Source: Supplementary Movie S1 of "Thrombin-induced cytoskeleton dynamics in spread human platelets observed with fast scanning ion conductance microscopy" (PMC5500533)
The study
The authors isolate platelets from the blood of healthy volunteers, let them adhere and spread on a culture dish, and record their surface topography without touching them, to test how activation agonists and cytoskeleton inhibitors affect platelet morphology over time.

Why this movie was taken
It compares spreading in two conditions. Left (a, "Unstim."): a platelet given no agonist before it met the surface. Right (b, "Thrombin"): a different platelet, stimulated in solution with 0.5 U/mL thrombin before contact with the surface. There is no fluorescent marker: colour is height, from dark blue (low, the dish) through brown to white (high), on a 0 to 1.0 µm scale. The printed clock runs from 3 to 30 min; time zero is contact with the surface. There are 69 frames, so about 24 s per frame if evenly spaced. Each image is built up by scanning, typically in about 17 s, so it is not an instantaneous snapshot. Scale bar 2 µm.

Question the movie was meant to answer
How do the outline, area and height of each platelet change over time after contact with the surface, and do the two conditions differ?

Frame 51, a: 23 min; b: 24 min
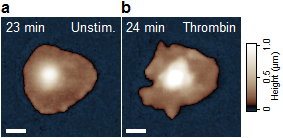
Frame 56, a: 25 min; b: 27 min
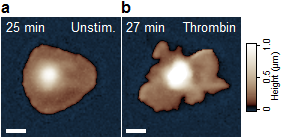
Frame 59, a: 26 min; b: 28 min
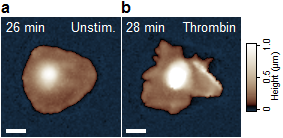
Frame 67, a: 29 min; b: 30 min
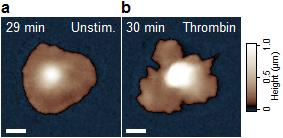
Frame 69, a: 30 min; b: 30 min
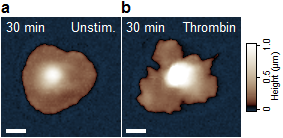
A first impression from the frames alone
A broad sheet folds back like a hinged flap: a straight rim swings inward about the lower side tip and merges with the body. Seen: the upper edge of the sheet thickens into a nearly straight rim (frames 56 to 57), becomes a straight diagonal ridge ending near the lower side tip (59), collapses to a steep patch nearer the body (61), then merges (63 to 65). The sheet between ridge and body stays thin while the ridge moves, and a low spiky fringe remains outside it. Inference: the free edge lifts and rolls up while one end stays anchored, so the ridge pivots instead of moving inward in parallel. Retrograde actin flow, membrane tension or myosin could drive it. A straight ridge suggests a taut fold, not a loose ruffle.

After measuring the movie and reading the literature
Platelet's thin edge heaps into a swinging ridge
In one thrombin-treated platelet, the edge of a thin sheet heaped up into a nearly straight ridge whose outer end swept about a point beside the cell body, not about the outer tip first proposed, and then broke up next to the body; it is probably a large example of the edge waves the authors already describe.

The tests that would show a true fold, a side view or labelled actin and adhesions, cannot be run on these movies. What follows is one full event in one platelet.

Thrombin-treated platelets keep moving their thin margins after spreading. Here one side sheet is widest in frames 55-56; its upper edge then thickens into a nearly straight ridge that turns through 57, 58 and 59 and breaks down next to the body in 60-62.

Height maps confirm the ridge. It lengthens from 1.4 to 3.9 um, stands about 0.66 um high on a sheet that averaged 0.26 um, and in frame 59 is straight to 0.05 um rms. Its angle goes from about 3 to 45 degrees in two intervals. The first reader put the hinge at the wrong end. The upper end, where the ridge meets the body, shifts under 0.2 um per interval, while the outer end sweeps 1.3-1.4 um and arrives at the lower tip in 59; nine of nine settings agree for 57 against 59. Lines of 58 and 59 alone cross more loosely, and in 60-61 both ends move. The body shoulder could also hide the true inner end.

The sector loses a third of its area from 56 to 60. Its volume falls 9% by 59, reads 3% down in 60, and is 19% down by 62. Material is mainly heaped up, but volume is only roughly kept, and a rolled sheet cannot be told from a thickened one. The spiky outline outside the ridge was left behind. Frames 64-69 repeat one image.

A smaller ridge at about the same site turns in 35-37, shortening as it goes. Ridges also rise, move and fade in S2 after thrombin and S5c before drug. The detector finds none in 69 unstimulated frames or in S2 frames 1-55. But 0 of 3 measured S2 sequences swing about a fixed end.

The authors describe lamellipodium waves along the edge at 30-100 nm/s after thrombin. The outer end here moves at about 50 nm/s, a clock-based estimate. Their area trace for this platelet dips at 28-29 min (Supp Fig 1b); Fig 1b skips the ridge. Ruffles folding back are standard in other cells.

The best reading is a large peripheral ruffle of the reported wave family, 75-80% likely. New is only one ridge's swing about a body-side point; its cause is untested.

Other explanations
1. True hinged flap folding about an anchored point (10-15%). For: straight 3.9 um crest; body-side end fixed within 0.2 um for two intervals; a ridge at about the same site in 35-37. Against: hinge is not the lower tip; pivot not held in 60-61; 0 of 3 S2 sequences swing this way. Needs a side view or labelled adhesions, not available: a top-surface map cannot tell a doubled sheet from a thick one.
2. Compaction or thickening in plane, without lifting (not separable from folding here; within the 75-80% as to cause). For: area lost, volume roughly kept. Against: crest narrow and about 2.5 times the sheet height.
3. Raster artefact or independent ridges (under 5%). Against: about 17 s per scan, ridge spans part of it, so motion during it is too small for a 45 deg tilt (estimate, not simulated); the body-side end is continuous over 57-59; 0 of 69 in the left panel. For: two images per minute cannot prove identity between scans; jagged steps on ridges may be scan lines.
4. Myosin pulling. The paper reports no effect of blebbistatin or Y-27632 on whole-platelet activity, and a fall with cytochalasin D and dynein inhibitors; neither tests this ridge.

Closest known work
PMC5500533 (source, opened): nearest; same platelet, lamellipodium waves at the same speed; left as new is only the swing of one ridge about a body-side point with area loss. PMC11507850 (opened, matched passages): review of ruffles; linear ruffles make the leading edge 'fold or crease backward and sometimes wave toward the cell center', with weak lamellipodium adhesion as a cause; other cells, no platelet pivot in passages read. PMC8042924 (opened, matched passages): Rac1-driven sheet ruffles in RPE1 cells that fold over and rotate when Rac1 is switched off; dorsal, optogenetic. PMC11961229 (not opened, search opening only): platelet volume by high-speed SICM; different question.

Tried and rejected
Pivot at the lower tip: rejected, nine of nine settings for 57 against 59. Frames 65-69 as a settled state: rejected, repeated images. Fringe growing after the ridge passes: rejected, 3 new pixels. Steady rotation through 60-61: not supported, angle in 60 depends on settings. Exact volume conservation: not supported, -9% by 59 and -19% by 62. Fixed pivot as a general rule: 0 of 3 S2 sequences. Ridge counts in S4-S6: rejected. Could not be run: a test of lifting or adhesion (no label, top surface only). Not done: tracking S5c, simulating the raster. Searches found no closer platelet paper; they match titles and abstracts only.

